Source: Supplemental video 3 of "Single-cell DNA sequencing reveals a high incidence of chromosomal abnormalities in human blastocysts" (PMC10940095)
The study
The authors thaw surplus human IVF embryos that were frozen at the morula stage and donated for research, culture them, separate the trophectoderm from the inner cell mass, and sequence the DNA of single cells to count chromosomes.

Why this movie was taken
It records the culture of one embryo before it was taken apart for sequencing. Videos 1–3 go with three example embryos (numbers 55, 4 and 29); by order this is probably embryo 29, but the file does not say so. One untreated embryo, thawed and placed in a well of an EmbryoScope time-lapse incubator (label: Well 7). Greyscale transmitted-light images, no fluorescent marker, one panel. The incubator takes an image every 10 min; the printed clock runs from 0.6 h to 21.1 h over 115 frames (its zero is not defined, probably the start of culture). No scale bar; the bright ring is not named in the paper.

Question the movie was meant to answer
How do the shape, size and internal organisation of this embryo change during culture after thawing, and how does its morphology compare with that expected at this stage?

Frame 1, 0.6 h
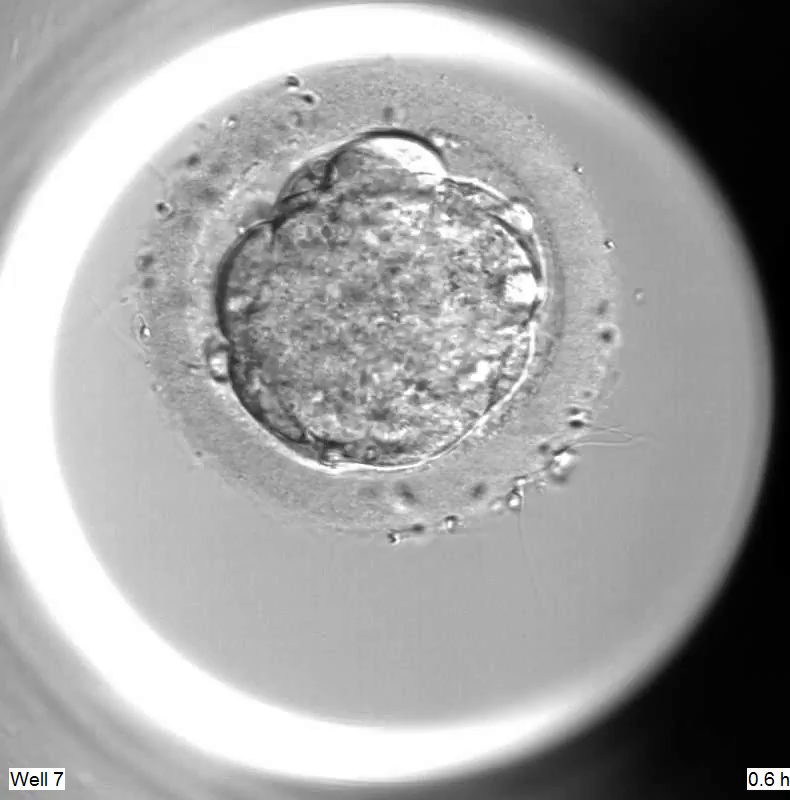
This human embryo is at the stage when its first two lineages separate. In a morula, E-cadherin adhesion and cortical actomyosin draw the blastomeres together (compaction). Outer cells then polarise, seal tight junctions and become trophectoderm, the future placental lineage, while enclosed cells form the inner cell mass. Ion transport by the trophectoderm, with water following, normally inflates a blastocoel that stretches and thins the zona pellucida. The culture tests whether this embryo resumes that programme after thawing, before its two lineages are separated and their chromosomes counted cell by cell.

At 0.6 h the embryo looks like a largely compacted morula: most cells have merged into one granular mass whose internal borders cannot be traced, so cells cannot be counted. Compaction seems incomplete, because rounded, clearer domes bulge from one pole and smaller ones along the flanks; these could be loosely attached or excluded blastomeres, fragments or blebs left by freezing and thawing. No definite blastocoel or inner cell mass is distinguishable, and the small bright pockets could be fluid or refractile gaps. The zona remains thick, with no sign of stretching, and fine filaments at its outer edge are probably tails of sperm left from insemination. The smooth, continuous outline suggests much of the embryo survived thawing, but only later behaviour can show that.

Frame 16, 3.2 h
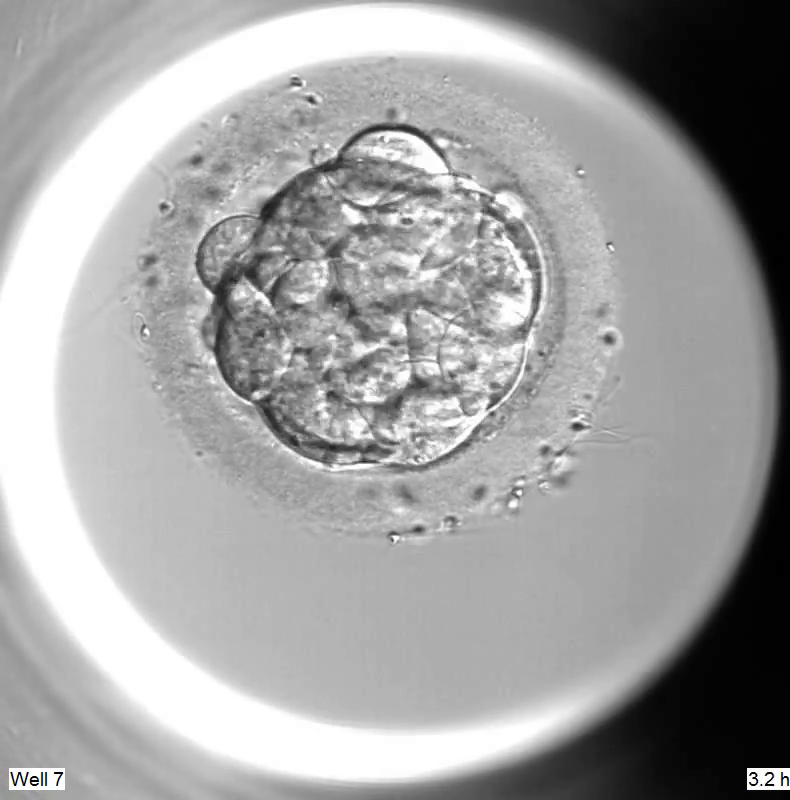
The embryo's cells are changing shape and contacts, so living, contractile cells have survived thawing, but it has not yet begun to expand. At 0.8 h the mass is still granular. By 1.4 h curved cell borders emerge, and by 3.2 h many individual cells can be made out, with clefts and small clear gaps between them. From about 2.3 h cells along one flank bulge outward, and by 3.2 h one rounded cell or bleb stands clear of the mass, while the large dome at the pole persists.

This looks like partial loosening of compaction: probably E-cadherin contacts weaken or cortical tension shifts, letting cells round up. Recovery of cell volume after cryoprotectant removal, or divisions I cannot resolve, could contribute, and a slight focus shift may sharpen some borders. The gaps could be early fluid pockets, but no single cavity has formed, and the embryo's overall size and thick zona are essentially unchanged.

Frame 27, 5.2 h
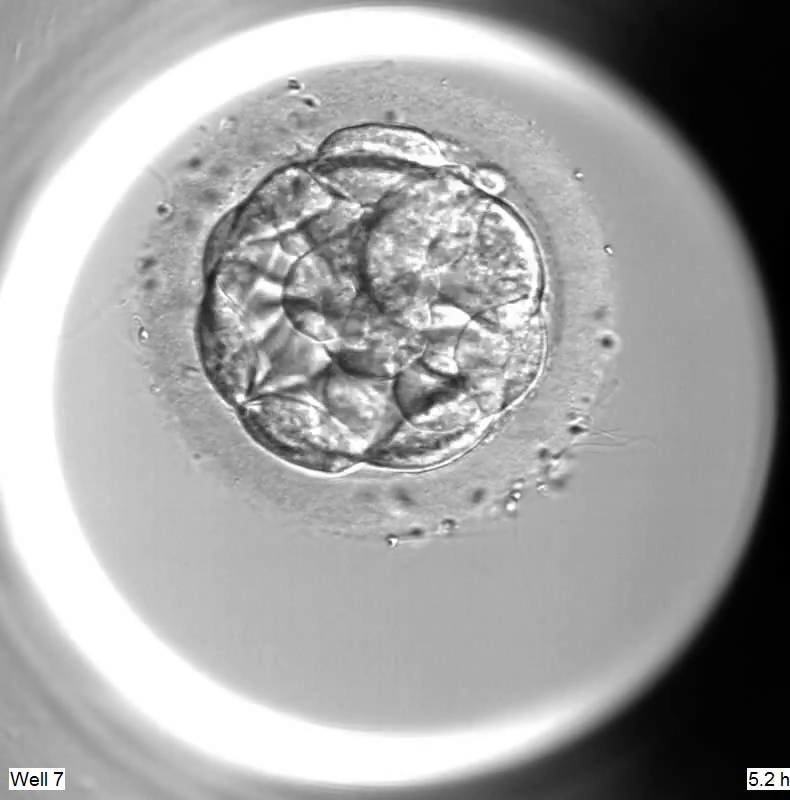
The embryo now appears to be starting to cavitate, with fluid collecting in several places between its cells. Clefts widen from about 4.0 h, and by 5.2 h clear, angular spaces lie beneath the outer cells of one flank, crossed by thin strands that are probably stretched cell edges or remaining contacts. Probably Na⁺/K⁺-ATPase in the outer cells drives ions inward, water follows and tight junctions retain it. In mouse embryos such pressurised pockets pry contacts apart and later merge into one blastocoel. Loosened adhesion alone could also open gaps, but the cells along this flank flatten into a smoother rim, which favours a sealing trophectoderm.

The cell that stood clear at 3.2 h flattens into that rim, so it was probably a living outer cell rather than a detached fragment, and the polar dome becomes lower. A large rounded mass, perhaps several cells, stands out opposite the spaces, but it cannot yet be called inner cell mass. The embryo widens only slightly, and the zona remains thick.

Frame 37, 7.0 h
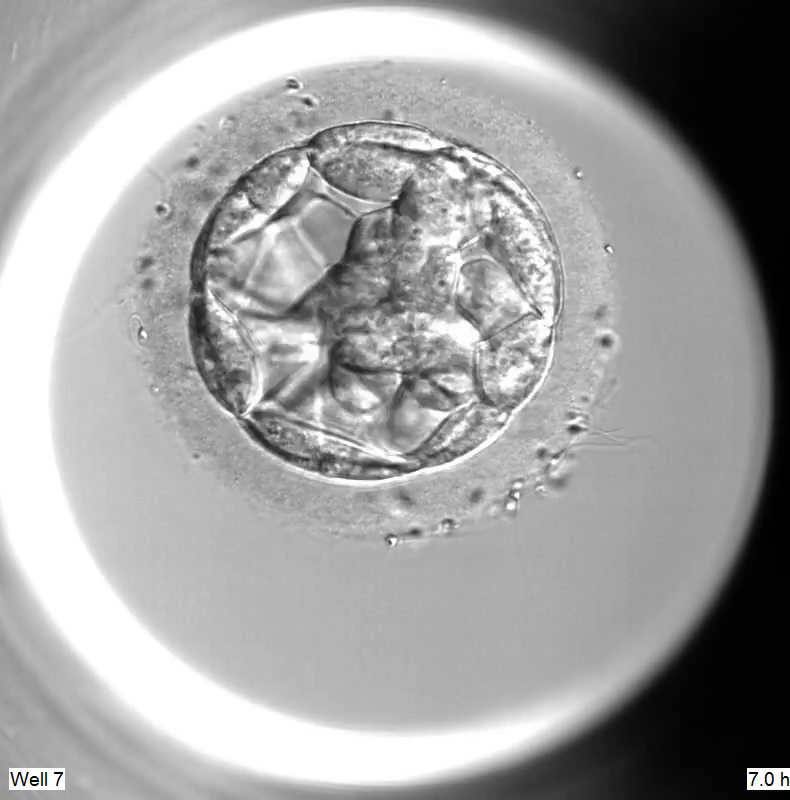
The embryo is now clearly cavitating, and its outer cells are becoming a continuous epithelium. The first fluid spaces enlarge inward, and from about 6.1 h another clear space opens on the opposite side, within the region of the large rounded mass. That mass bulges outward until about 5.8 h; by 6.1 h its outer part has spread into a granular layer along the rim, perhaps by flattening or by a division I cannot resolve. The polar dome also sinks into the outline, and by 7.0 h the rim is nearly circular, as expected if fluid pressure stretches a sealed trophectoderm. This strengthens active fluid transport over simple loosening of adhesion.

Thin partitions and strands still cross the spaces, so whether they connect is unclear. The remaining cells gather into an irregular central mass, possibly including future inner cell mass. The embryo widens by roughly 5–7%, while the outer zona stays in place: early blastocyst formation without marked expansion.

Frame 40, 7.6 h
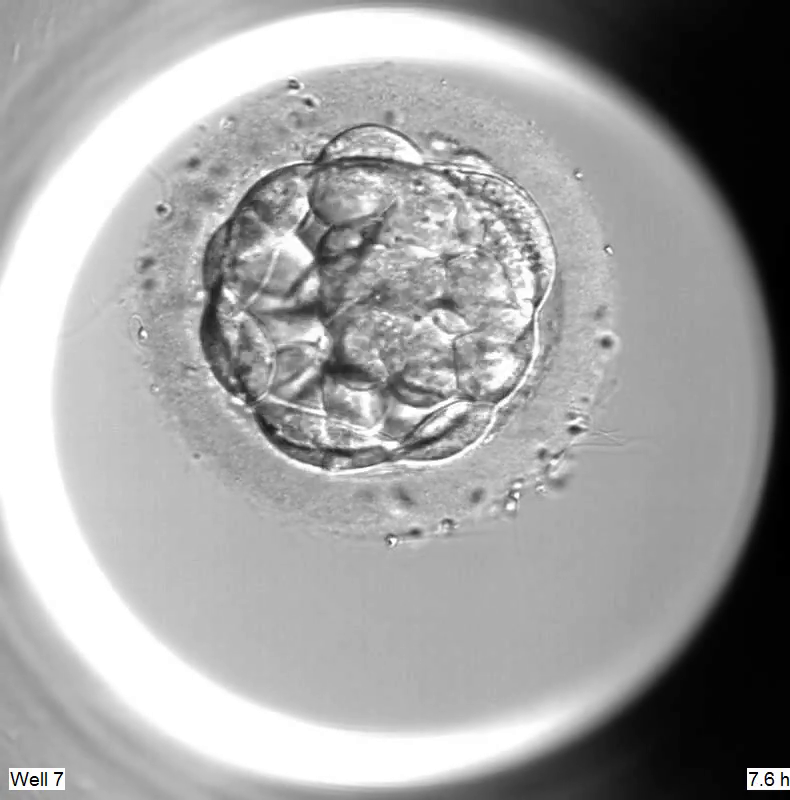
The young blastocyst is partly collapsing: its cavities lose fluid and the stretched outer cells recoil. Little has changed at 7.2 h, but by 7.4 h the smooth rim is scalloped, and by 7.6 h individual outer cells bulge, the spaces have narrowed and the inner cells have spread into a crowded mass. The embryo narrows by about 5% in width and more along the polar axis if the dome is excluded, pulling away from the zona, whose outer edge stays put.

Hours of filling undone within about 20–30 min suggest leakage through the epithelium rather than slower pumping. Probably pressure or cortical actomyosin tension opened immature tight junctions; in mouse, dividing trophectoderm cells can also weaken the seal, but I cannot identify a division here. The polar dome rises again, so its cell had probably been flattened, not fully integrated. Several strands and spaces persist, so the collapse is incomplete. Brief collapses are common in cultured human blastocysts; re-expansion would show whether the seal recovers.

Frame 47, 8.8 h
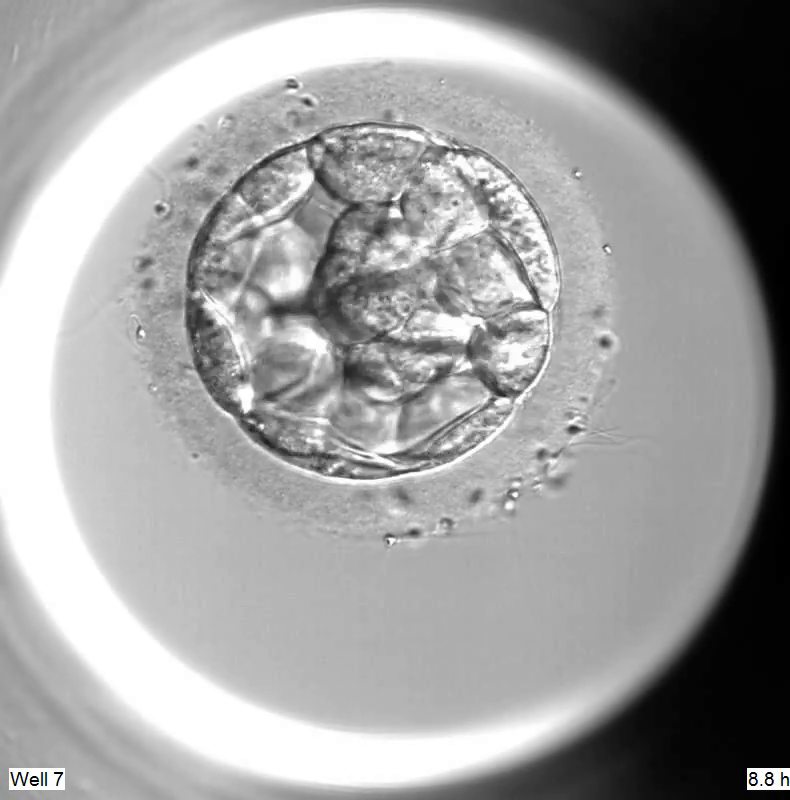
The epithelium has resealed and the young blastocyst is refilling, so the collapse was a temporary leak rather than a failure of the trophectoderm. The outer cells are still scalloped at 7.9 h, then stretch into a smoother rim from 8.1 h, and by 8.8 h the embryo has regained about 6% in width, roughly its size before the collapse. Refilling over about an hour, after a loss within 20–30 min, fits tight junctions closing again while Na⁺/K⁺-ATPase-driven fluid transport continues.

As fluid returns, spaces along one flank widen and the inner cells draw into a more distinct, lobed mass toward the opposite side. This may include the inner cell mass, but partitions still cross the fluid. The polar dome flattens as the embryo's border rises to meet it, probably pressed against the zona, which remains thick. A rounded cell with a line across it stands out at 8.5 h and is lost by 8.7 h; it could be dividing, but I cannot follow two daughters.

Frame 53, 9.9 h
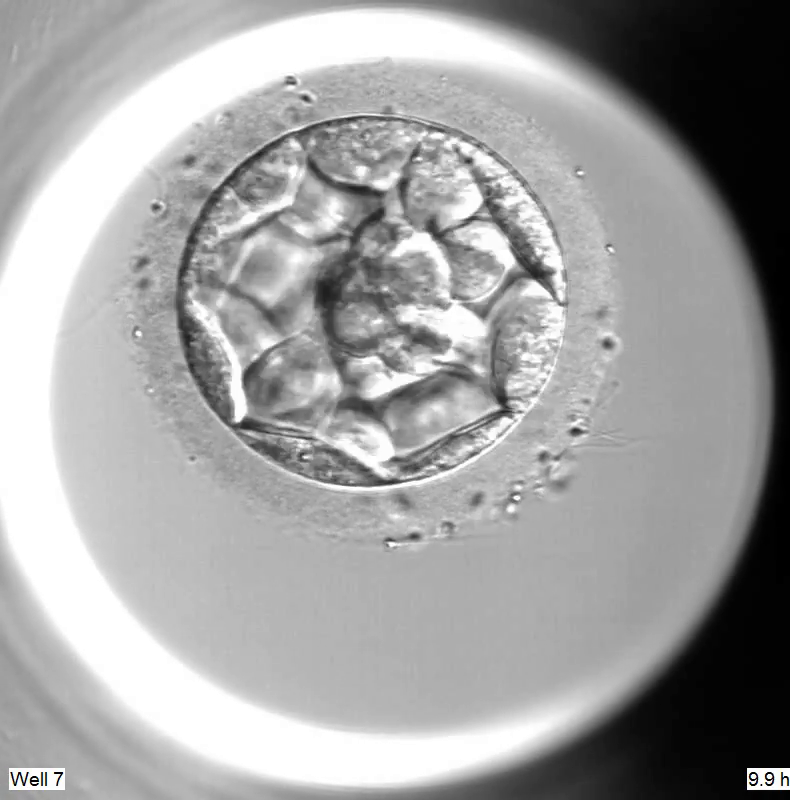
The resealed blastocyst keeps filling and is starting to press on its zona. It gains roughly 3–4% in diameter, passing its pre-collapse size, and the outer cells draw into an almost perfectly circular rim with no dome projecting, a sign that the trophectoderm now holds pressure. Material on the outer zona moves slightly outward on every side, so the zona may be beginning to stretch, though it remains thick.

From about 9.4 h clear gaps widen between the inner cells and the rim, and by 9.9 h a smaller, lobed central cluster stands apart, with several large cells still bulging inward around it. The cluster may include the inner cell mass, but focus alone cannot place it in depth. Polygonal borders are now sharp across one flank; some strands I took for partitions crossing fluid are probably junctions of trophectoderm cells seen face-on. One cell there rounds up around 9.6–9.7 h and is angular again by 9.9 h, possibly a division, but I see no clear daughters.

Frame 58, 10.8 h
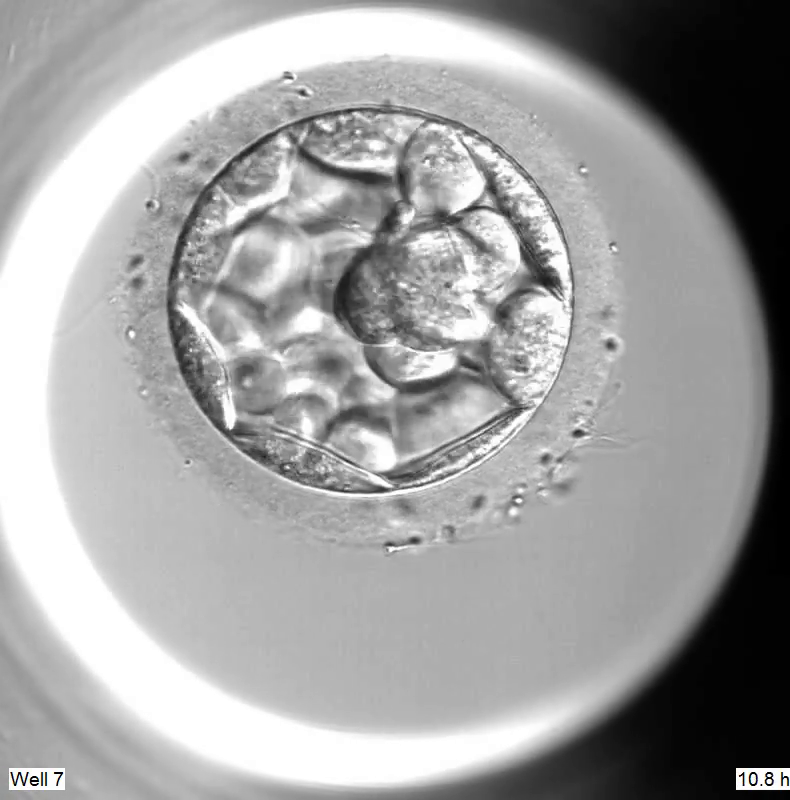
The blastocyst's fluid spaces appear to be opening into one larger blastocoel while its inner cells gather into a tighter cluster. The broad neck linking the cluster to an outer cell at 9.9 h thins and gives way around 10.5 h, leaving a small knob on the cluster by 10.6 h. Fluid pressure probably pulled this contact apart, much as pockets merge in mouse embryos, although how separate the spaces were cannot be judged in one focal plane.

The cluster's separate lobes blend into a smoother, compact mass, drawn toward the large cells on one side as clear space widens opposite. Adhesion and cortical tension probably pull these cells together. This strengthens the case for an inner cell mass, although its identity and depth remain unproven.

A large cell beside the cavity loses its outline between 10.1 and 10.3 h, and smaller profiles lie there by 10.8 h; it may have divided, or flattened and exposed cells beneath. The embryo gains about 4% in diameter. Material on the outer zona shifts outward by less than the embryo's edge, so the zona is probably being slightly stretched and thinned.

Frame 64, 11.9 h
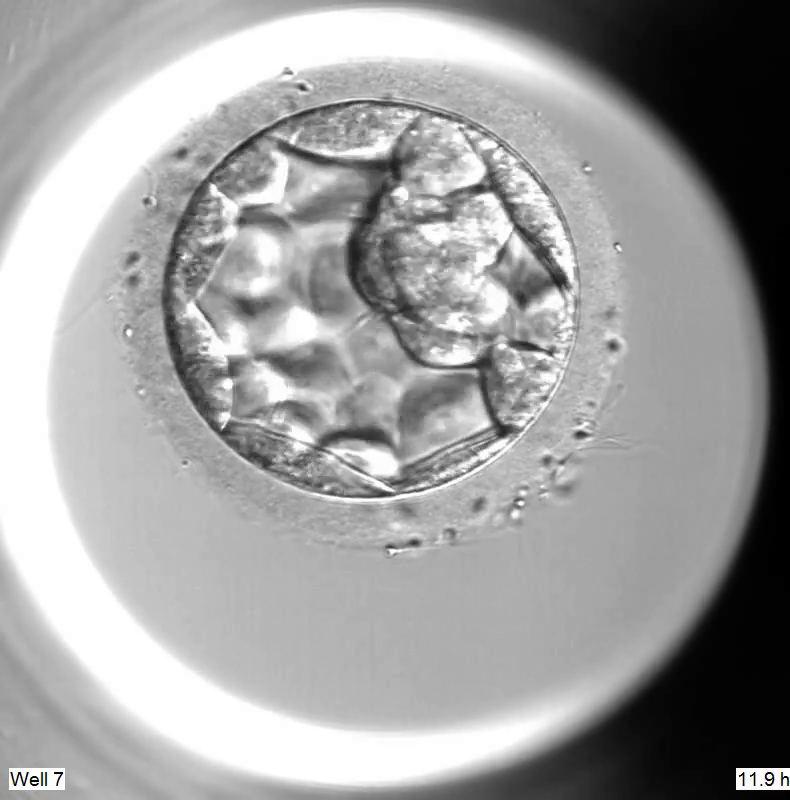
The blastocyst is settling its inner cells against one side of the wall while fluid clears the opposite side. The cluster draws toward the flank cells until about 11.4 h. By 11.7 h it has spread along them, closing the gap to the large outer cell it had pulled away from, so that separation was not lasting. Its cells probably extend their adhesive contacts while cavity pressure and cortical tension keep the cavity-facing surface smooth. This off-centre arrangement fits an inner cell mass beneath polar trophectoderm, though identity is unproven and some overlap may be cells at different depths. A clear pocket remains behind the cluster.

The large flank cell loses its rounded outline at 11.0 h, and two smaller cells lie in its place from about 11.2 h and are well separated by 11.9 h. This is the best candidate division so far, although no chromosomes are visible. The embryo grows about 3% in diameter without collapsing, so the seal held throughout; the zona stretches only slightly and remains thick.

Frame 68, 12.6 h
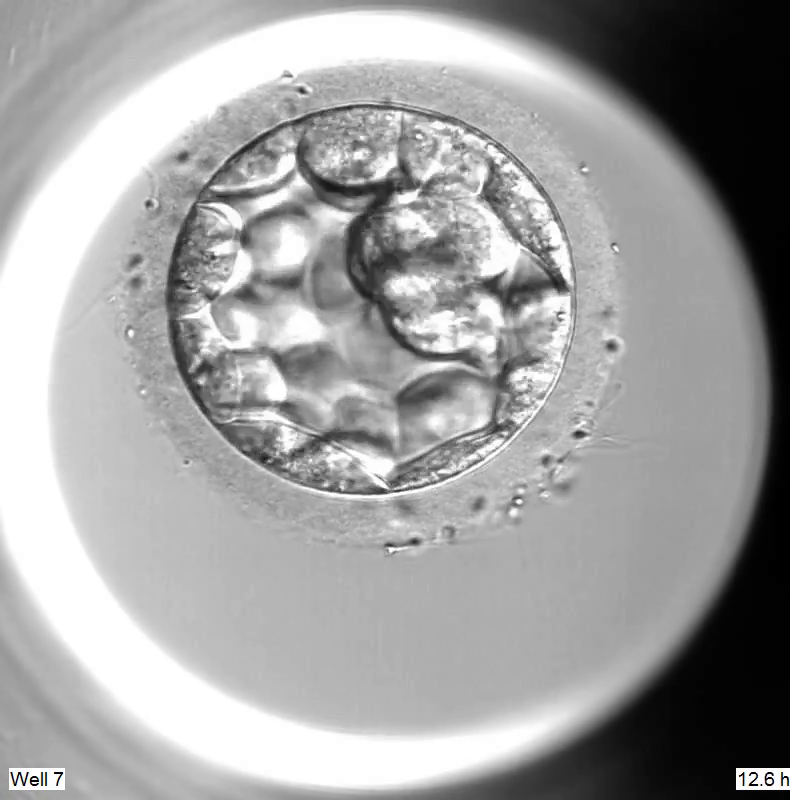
The blastocyst pauses its expansion and slackens slightly, probably as it begins to lose fluid. From about 12.1 h, outer cells that had been stretched into angular shapes thicken and bulge into the cavity, first on the side away from the cluster. Diameter holds until about 12.4 h, then falls by about 2% by 12.6 h. Material on the outer zona moves slightly inward, so the zona probably recoils elastically, supporting the earlier inference that it was under stretch. The rim stays circular, unlike in the earlier collapse. Either a small leak lowered pressure or contracting trophectoderm raised it and forced fluid out; the order, with shape change first, cannot separate these.

The cluster also tightens: a dark cleft divides it into two lobes, and its contact with the flank narrows to a taper. At 12.4 h a clear, rounded protrusion, probably a bleb, stands on its cavity face; it is gone by 12.6 h. A fine strand there, perhaps a cytoplasmic string, is no longer visible after 12.3 h.

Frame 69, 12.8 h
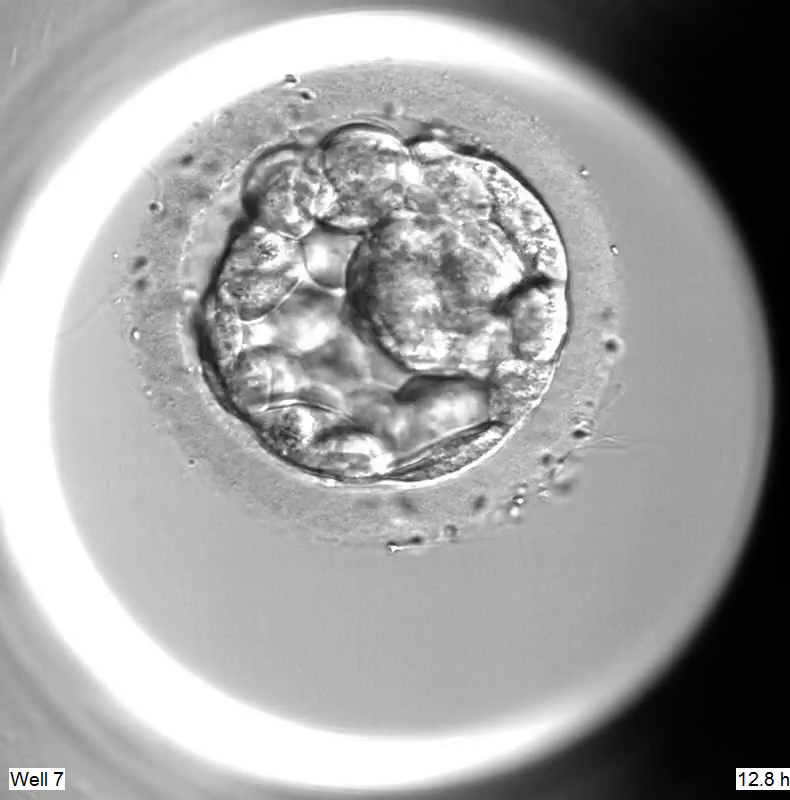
The blastocyst collapses for a second time, so the slackening at 12.6 h was the start of real fluid loss. Within one 10-min interval it loses roughly 8% of its diameter, more than a fifth of its volume if near-spherical. Pumping that merely slowed could not empty it so fast; fluid probably escaped through opened tight junctions, though whether contraction or a weak seal came first remains unresolved.

The collapse is lopsided. Trophectoderm away from the cluster's flank peels off the zona and its cells round into separate domes, while cells beside the cluster stay near the zona. The leak may lie on the detached side, or cells there may simply recoil more freely. The zona's inner face shifts inward there more than its outer debris, so it thickens as it recoils, confirming it had been stretched.

A clear lens caps the domes on the detached shoulder, and a thinner clear crescent lies over the granular outer cell at the pole, where a dome rose during the first collapse. The polar one could be that poorly integrated cell reappearing; either could be a bleb.

The cluster's two lobes merge into one rounded mass as its cleft fades, and the cavity narrows but persists.

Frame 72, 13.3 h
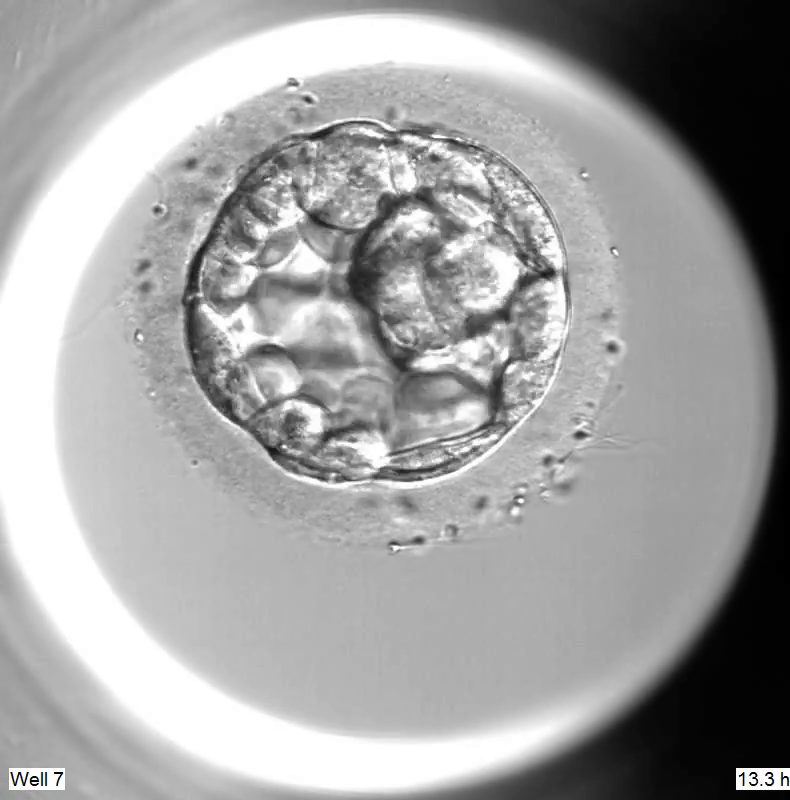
The blastocyst has resealed and begun to refill, so the second collapse, like the first, was a temporary leak. Its size barely changes until 13.0 h, then its width grows by about 3–4% by 13.3 h, regaining roughly a third to a half of the lost diameter. Almost all of this comes from the detached side, where the domed trophectoderm cells flatten back into a smoother rim against the zona. Tight junctions have probably closed there while ion-driven fluid transport continued.

The clear lens on the detached shoulder is pressed into a thin crescent by 13.2 h and is gone by 13.3 h. The advancing wall may simply have flattened it, or a bleb may have been retracted. The crescent at the pole persists as a low lens between the granular cell and the zona, which fits a poorly integrated cell better than a brief bleb. A rounded clear bulge into the cavity swells at 13.0 h, then shrinks and fades; it could be another bleb or a stretched cell.

The presumptive inner cell mass stays rounded until 13.2 h, then shows clefts between several lobes by 13.3 h as gaps widen around it. Its earlier merging was therefore close packing, not lasting compaction. A large cell on the detached flank gives way to smaller profiles, but division cannot be separated from rearrangement.

